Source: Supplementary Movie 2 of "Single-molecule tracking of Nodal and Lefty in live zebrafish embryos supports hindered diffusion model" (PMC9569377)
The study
The authors image single molecules of the secreted signalling proteins Nodal (Cyclops, Squint) and Lefty (Lefty1, Lefty2) in live zebrafish embryos, between the 128-cell and sphere stages, with a reflected light-sheet microscope, and ask how they move in the space between cells.

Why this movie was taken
It is the Cyclops example in a set with one movie per protein. Embryos were injected at the one-cell stage with mRNA for Cyclops fused to a HaloTag, labelled with JF549 dye (561 nm), and mRNA for membrane GFP, used to find cell outlines. Left: raw single-molecule signal (white spots); small cyan circles appear to mark detected spots (not explained in the text). Right: map that adds up detections per 2 × 2 pixel bin over the movie, on a Viridis-type colour scale (dark purple few, yellow many). Outlines in both panels: blue, cell-cell interfaces; red, extracellular cavities. 11.7 ms per frame, 1000 frames, clock 0 to 11.68 s. Scale bar 5 µm.

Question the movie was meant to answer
Where are Cyclops molecules detected relative to the outlined interfaces and cavities, and how are the detections distributed over time?

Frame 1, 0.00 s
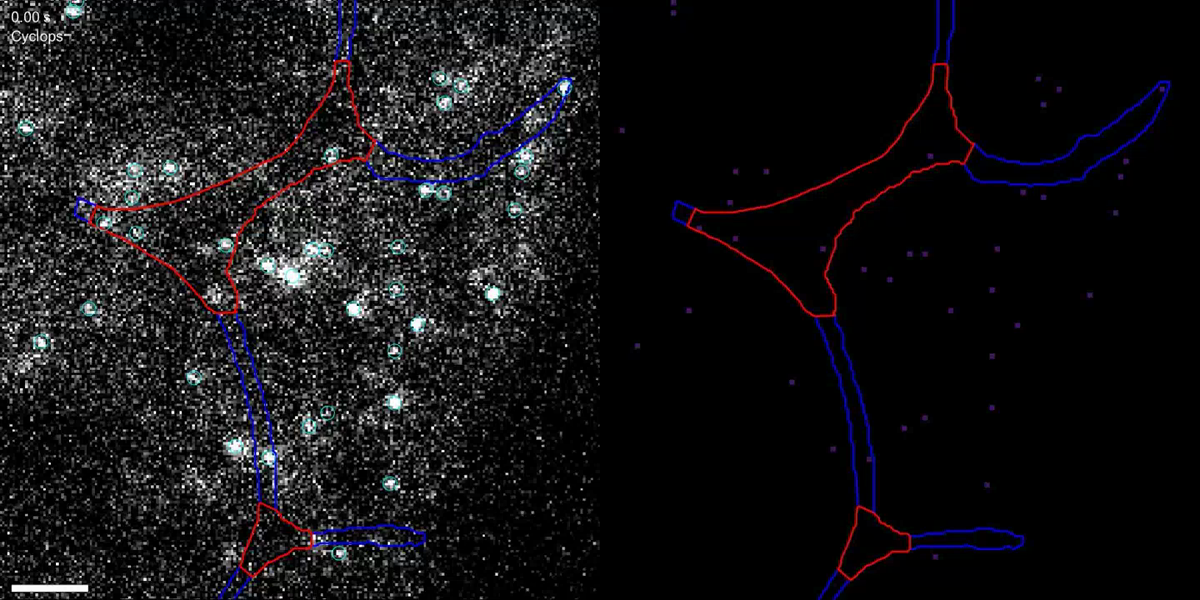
The system is the blastoderm of an early zebrafish embryo, where rounded cells press together along narrow interfaces and leave fluid-filled cavities where several meet: here a large one among four cells and a smaller one among three. Cyclops is a Nodal ligand that cells make in the secretory pathway and release. From other work, it signals through activin-type receptors with the co-receptor Oep to specify mesendoderm; Oep limits Nodal range by capturing ligand (PMC8266389), Cyclops forms a shorter gradient than its sibling Squint (PMC4887204), and Lefty antagonises both. Because the mRNA was injected at the one-cell stage, these cells probably all produce tagged Cyclops, so the movie probes local mobility and binding rather than a gradient from a source.

At this instant, a few dozen Cyclops molecules are detected, mostly within the cell bodies. The brightest group lies in the cell just beside the large cavity, probably several molecules in secretory or endocytic vesicles. Four lie in that cavity, close to its margins, and only a couple sit within interfaces. Free Nodal in this embryo diffuses at about 60 µm²/s (PMC4887204), enough to move one to two micrometres per exposure and blur below detection, so the open cavity may hold more Cyclops than is detected. The map holds only isolated single detections, so no site yet shows repeated occupancy.

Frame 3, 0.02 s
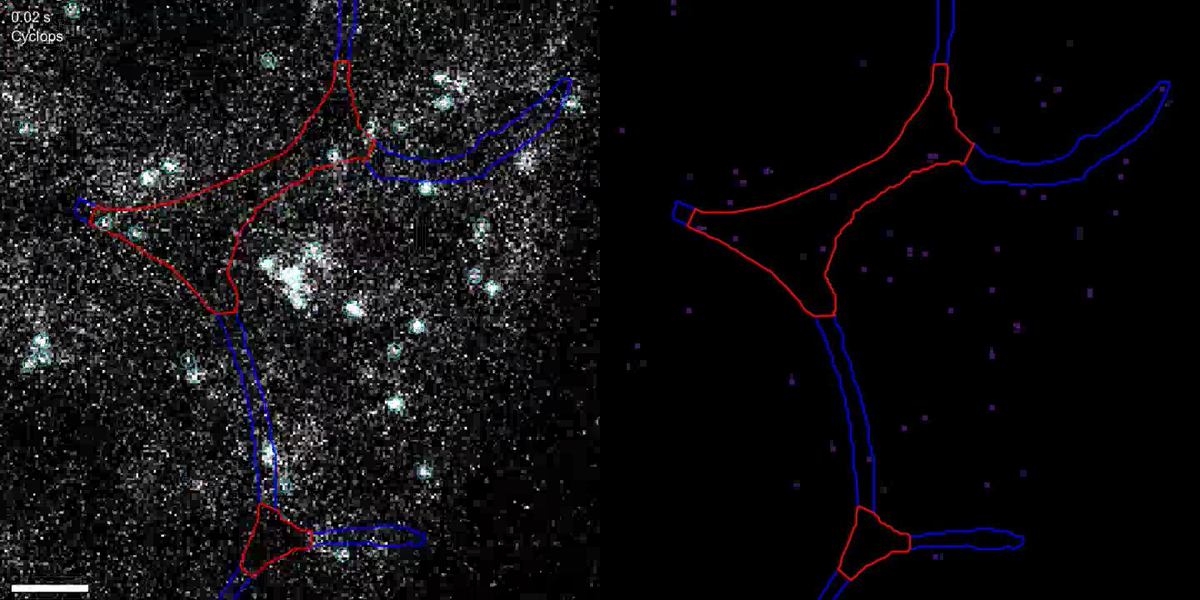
Over about 20 ms, Cyclops sorts into molecules that stay put and molecules that do not. Several intracellular spots remain in place, as do two at the narrow corner of the large cavity, one in the cavity arm near the curved interface, just off its lower wall, and one in the long interface. Free diffusion would carry a secreted protein about two micrometres in this time, so these molecules are probably held: in vesicles inside cells, and on membrane or matrix at the cavity margin and interface. Receptor binding is one possibility, but the movie does not identify the partner.

The detected molecule by the cavity wall facing the bright cell is gone, and so is the diffuse signal at the cavity's lower tip. They may have diffused away, left focus, blinked or bleached.

The bright intracellular group now extends further. Motor transport covers only tens of nanometres in this interval, so additional molecules entering focus or fluorescing is likelier than vesicle movement. The map is still sparse, with detections just starting to recur at or beside earlier ones.

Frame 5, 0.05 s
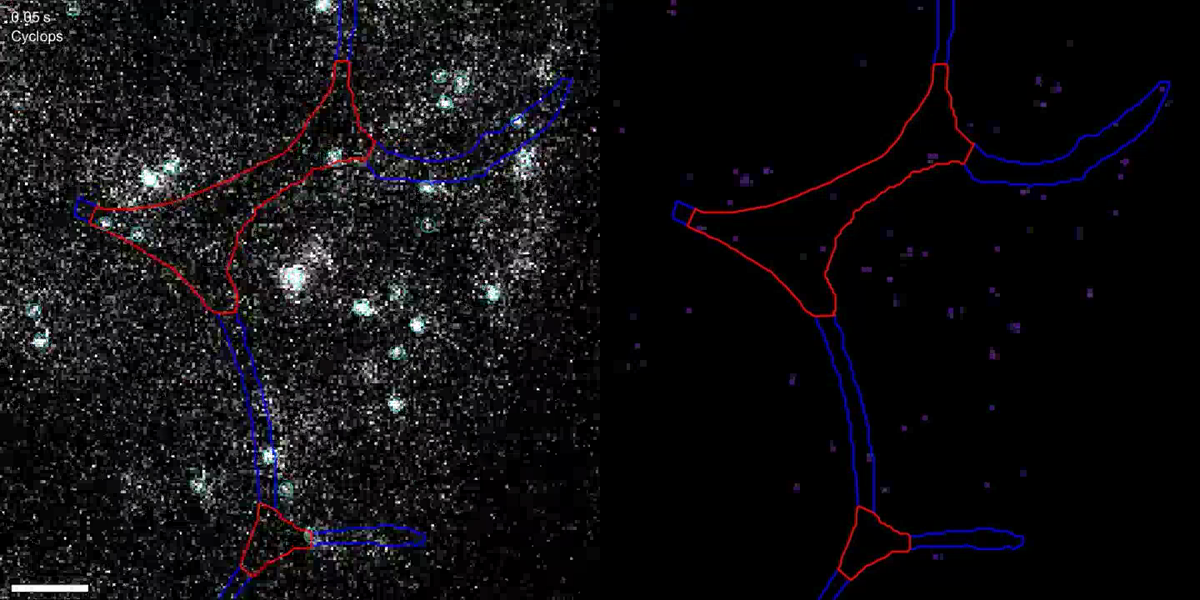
Some extracellular Cyclops molecules keep their positions, which strengthens the case that they are bound. The two at the narrow corner of the large cavity, the one in the arm near the curved interface and the one in the long interface have now all held for about 45 ms. Free diffusion would probably have carried them two micrometres or more. Membrane or matrix could hold them, but the frames do not show which.

New detections appear at the edge of the curved interface and where the small cavity meets its side interface, while one at the large cavity's junction with the curved interface is lost. These could be binding and release, but also blinking, bleaching or focus changes.

The bright intracellular group shrinks back to a compact core with a faint neighbour, so its earlier spread was transient. The core is probably a vesicle carrying several molecules. Nearby detections now accumulate on the map mainly inside cells, where intracellular Cyclops persists.

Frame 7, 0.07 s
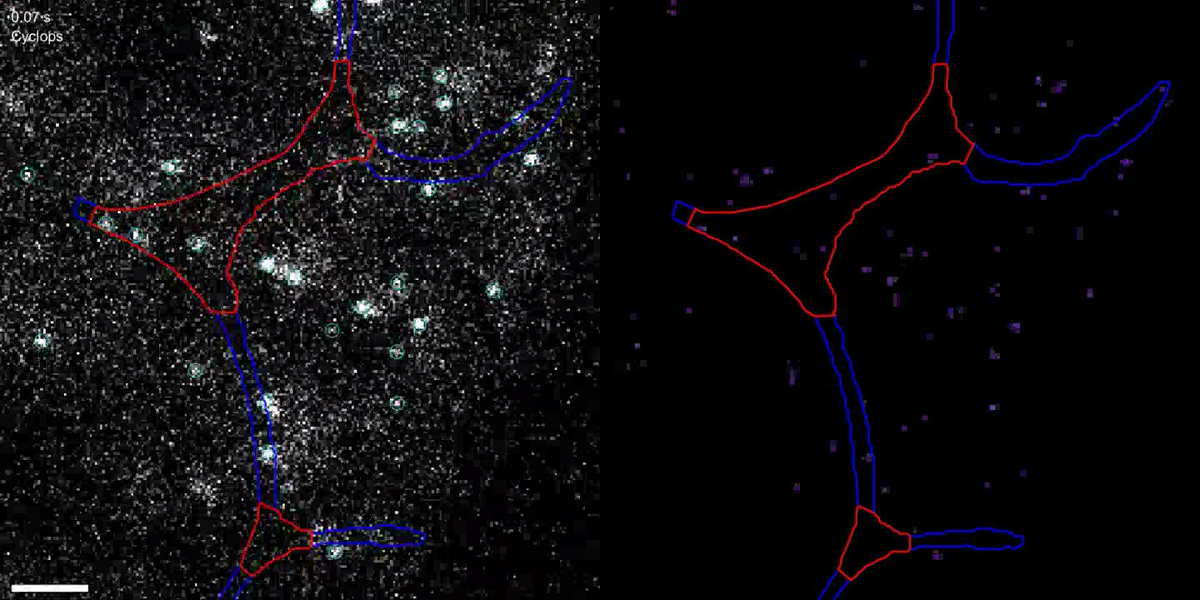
Cyclops continues to behave as two populations, one held in place and one that comes and goes. The pair at the narrow corner of the large cavity and the molecule in the long interface have now kept position for about 70 ms, which further supports binding to membrane or matrix. The molecule in the arm near the curved interface drops below detection but leaves weaker signal at the same spot, so dimming fits better than departure. The one at the curved interface's edge holds for at least 23 ms. Several intracellular spots also persist, probably in vesicles.

Turnover elsewhere is quick. The molecule at the small cavity's side junction is lost. New signals appear in the open part of the large cavity and along the edge of the long interface, where a surrounding haze could come from moving molecules. These short visits fit brief or weak binding, but blinking, bleaching and focus changes remain possible.

Beside the large cavity, the intracellular core dims and narrows while a second spot returns about 2 µm away, at a site already occupied at 0.00 s. That favours blinking or repeated occupancy of two separate sites, and overlap of molecules could explain the core's earlier brightness, so my reading of it as a multi-molecule vesicle is less secure.

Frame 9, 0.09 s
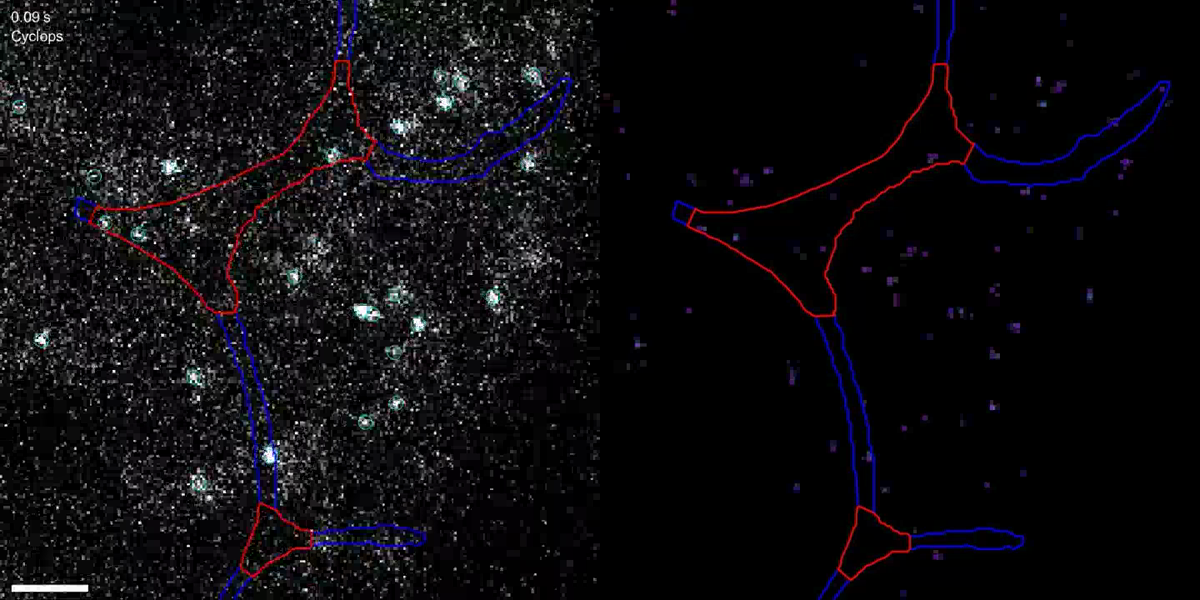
Cyclops again separates into retained molecules and brief visitors. The pair at the narrow corner of the large cavity and the molecule low in the long interface have now kept position for about 90 ms, so binding to membrane or matrix there remains the best reading. In the cavity arm near the curved interface, Cyclops is detected again exactly where it was at 0.00 to 0.05 s, so this is a fourth retained molecule whose fluorescence flickers. By contrast, the molecule in the open cavity and the one along the upper edge of the long interface, with its haze, are lost within about 20 ms, as expected for mobile or weakly held ligand, though bleaching or focus could do the same.

Inside the cell beside the large cavity, the spot nearer the wall is lost and its neighbour dims, further weakening my multi-molecule vesicle reading. Deeper in that cell, a second detection beside a persistent spot probably reflects two overlapping molecules. The map remains sparse, so it cannot yet show where Cyclops is most often retained.

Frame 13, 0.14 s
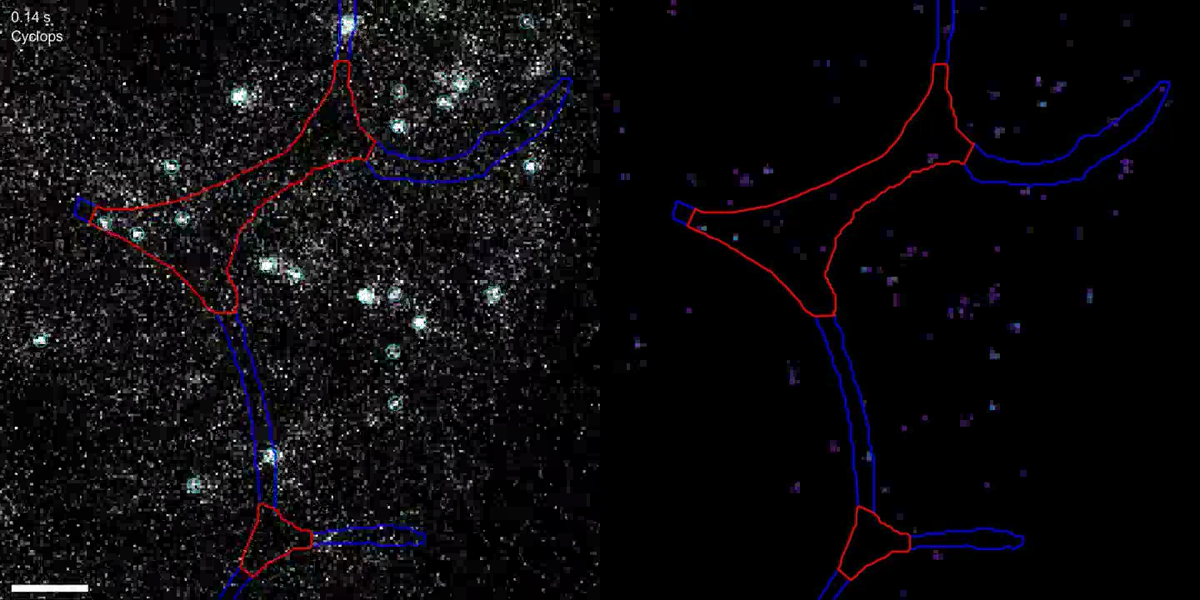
Retained Cyclops remains in place while other molecules appear, shift and vanish around it. The pair at the narrow corner of the large cavity and the molecule low in the long interface have now held for about 140 ms, although the latter dims slightly at times. In the arm near the curved interface, the retained molecule is detected at 0.12 s and again dips below detection at 0.14 s, with signal still at its site. A new molecule in the interface above the cavity holds its position over about 23 ms, so it is probably briefly bound at least.

A third molecule enters the detections near the corner pair and shifts about 1 µm in 23 ms. If it is one molecule, it is moving slowly enough to detect; two separate molecules would look the same.

Inside the cell beside the cavity, the bright deeper spot lies almost 1 µm away after 45 ms, faster than motor transport. I called it persistent, but it was not fixed; it may be mobile, or a different molecule. A neighbouring spot disappears and returns at its site, suggesting blinking or missed detection, so not every loss is release.

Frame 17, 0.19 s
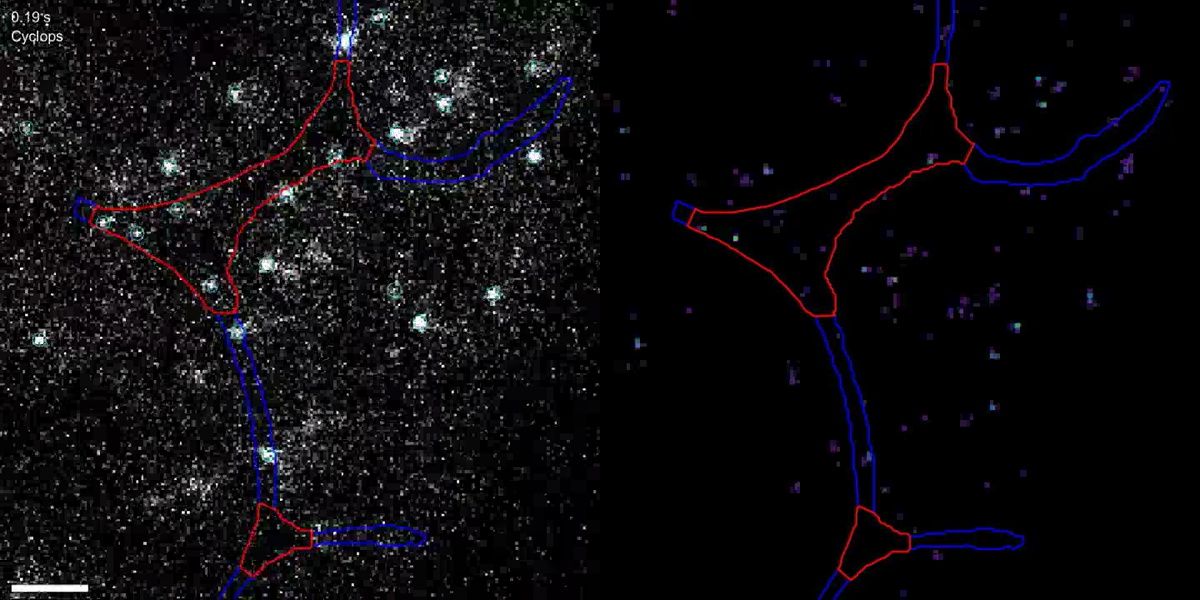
Extracellular Cyclops now shows several kinds of retention along the cavity margins and interfaces. The pair at the narrow corner of the large cavity and the molecule low in the long interface have kept position for about 190 ms, and the corner is starting to build repeated counts on the map. The retained molecule in the arm near the curved interface is detected again at its site at 0.16 and 0.19 s. Slower-than-free movement appears beside it: the third molecule near the corner drifts a further half micrometre or so and is still detected, and a new one at the cavity's lower tip shifts about half a micrometre in 23 ms, so neither is firmly held. Others are newly detected at the inner wall and the top of the long interface, too recently to judge.

In the interface above the cavity, Cyclops shifts about 1 µm toward the cavity in two steps over 45 ms. I called it bound, but it was not fixed: slowed diffusion, perhaps repeated weak binding within the narrow gap, fits better, though a succession of molecules could look the same.

Inside the adjacent cell, one of two neighbouring spots is lost, leaving haze, while others persist.

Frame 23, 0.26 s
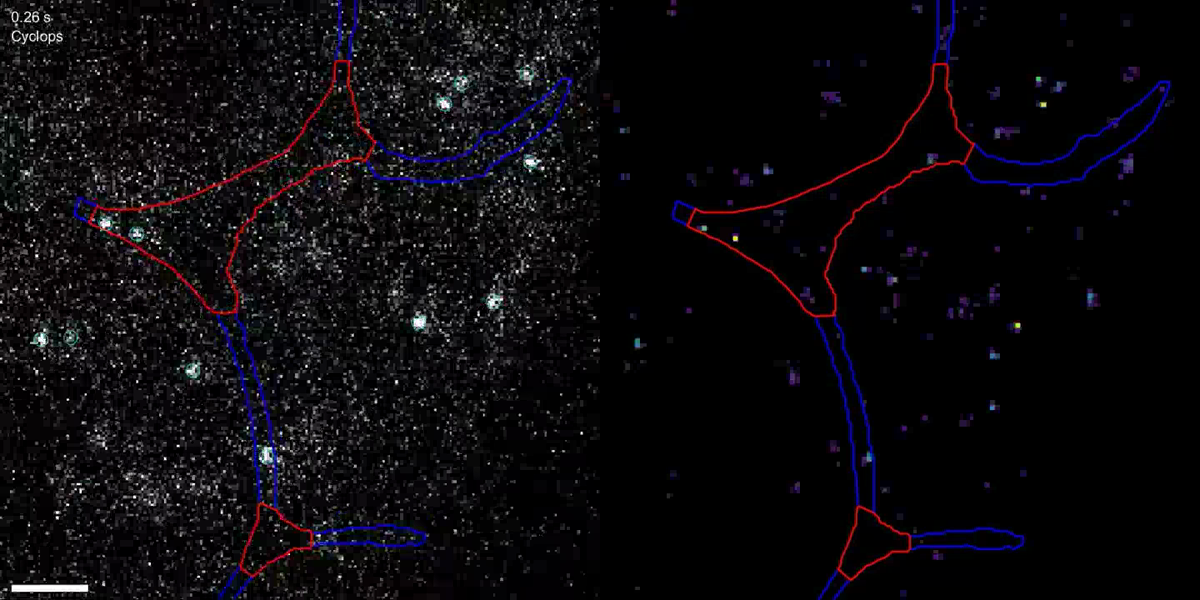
Mobile Cyclops clears from the extracellular space, leaving mainly the retained molecules. The molecule in the interface above the large cavity shifts about another 1 µm in 45 ms, reaches the cavity mouth and is then lost. That supports slowed movement within the narrow gap; escape into open fluid, where it would blur, is my guess, since bleaching or defocus could also end the track.

At the cavity's lower tip Cyclops is detected at two places within a micrometre of each other at 0.21 s and then fades, so it was at most weakly bound. The detections at the inner wall and the top of the long interface are also lost. In the arm near the curved interface, the retained molecule stays on its site to 0.23 s and is dark at 0.26 s.

The narrow-corner pair and the long-interface molecule have now persisted for about 260 ms. The long-interface molecule stays as bright as at the start while the haze over the whole field has roughly halved, so bleaching of the wider labelled pool is probably under way. One corner molecule and two persistent intracellular spots build the map's highest counts, so these peaks reflect long residence by a few molecules, not many arrivals.

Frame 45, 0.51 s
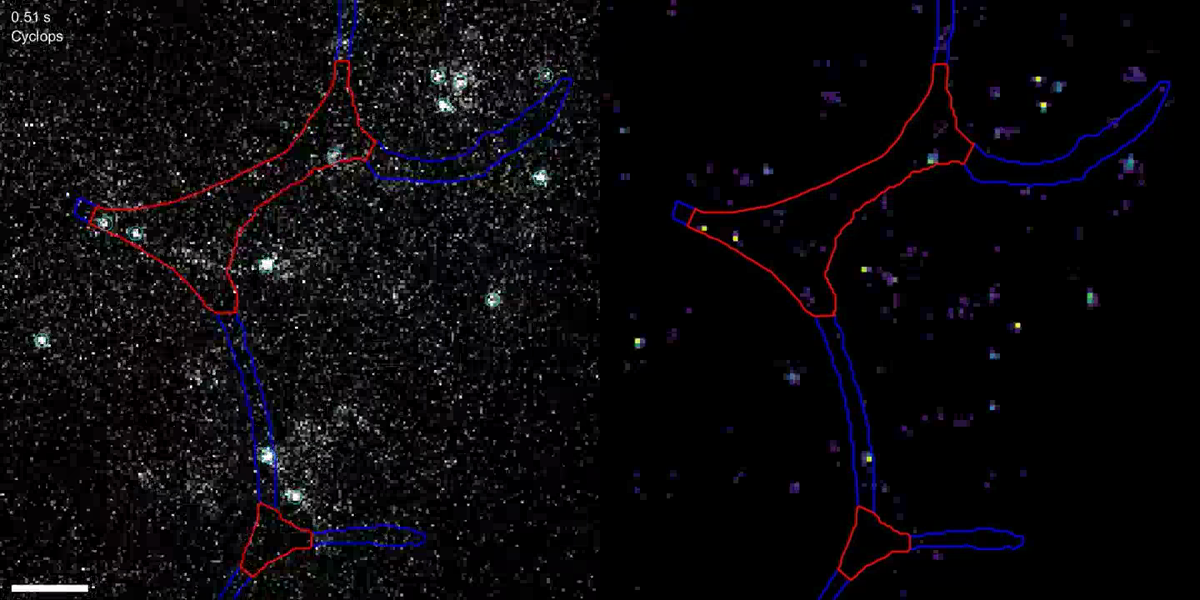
Cyclops keeps occupying a few fixed extracellular sites, and its signal there can drop out and return. Of the narrow-corner pair, the outer molecule goes undetected at times but comes back at the same position, so it is probably blinking or dimming below threshold while bound. The inner one and the long-interface molecule have now held for about 510 ms.

In the arm near the curved interface, Cyclops relights at its site by 0.28 s, after a dark gap of only one or two sampled frames, and stays through 0.51 s. It has therefore occupied this point, a fraction of a micrometre off the cavity's lower wall, for half a second, which makes it a fourth retained molecule rather than a series of visits. Others pass nearby only briefly. Low in the long interface a second molecule appears at 0.47 s and by 0.51 s lies about 2 µm away, at or inside the neighbouring cell's edge, so it moves while its neighbour stays fixed.

Inside cells, detections flicker at a recurrent site beside the large cavity, while two persistent spots are lost late in the interval. The map's new peaks thus still largely mark long or repeated occupancy, both inside and outside cells.

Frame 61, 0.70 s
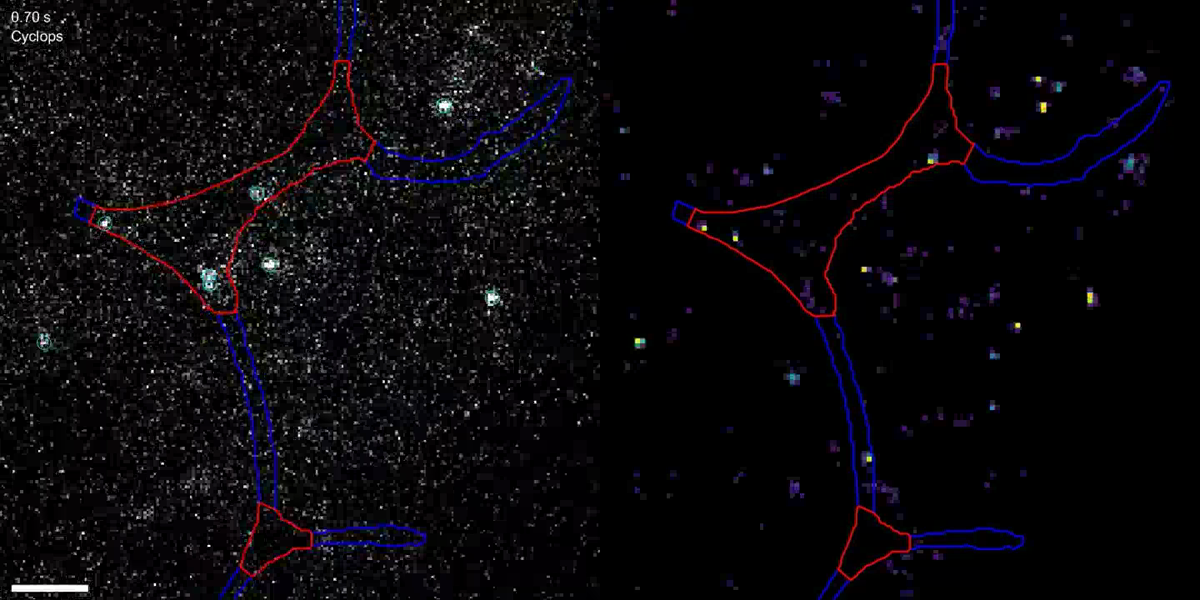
Cyclops's retention at the fixed sites turns out to be long but finite. The long-interface molecule keeps full brightness to 0.51 s and is gone in one step by 0.54 s, as expected of a single dye, and does not return. The molecule in the arm near the curved interface follows at about 0.56 to 0.58 s. At the narrow corner, both molecules hold to about 0.68 s, then only the outer, previously flickering one is detected. Release or bleaching would look the same, and the inner one may only have blinked.

Mobile Cyclops still visits the large cavity and, briefly, the interface above it: signal appears at the lower tip, then in the open lumen, then near the inner wall and back near the tip. Two nearly overlapping detections there could be one molecule smeared by movement. Beside the lower long interface, a molecule followed in each sampled frame creeps from the neighbouring cell's edge into the interface, covering nearly 2 µm in about 0.12 s before it is lost. That is too fast for motor transport and slower than free ligand, probably slowed diffusion along membrane or in the narrow gap.

Inside the adjacent cell, the recurrent site beside the cavity goes dark and reappears in place, favouring blinking or repeated occupancy. A deeper persistent spot now joins the map's peaks.

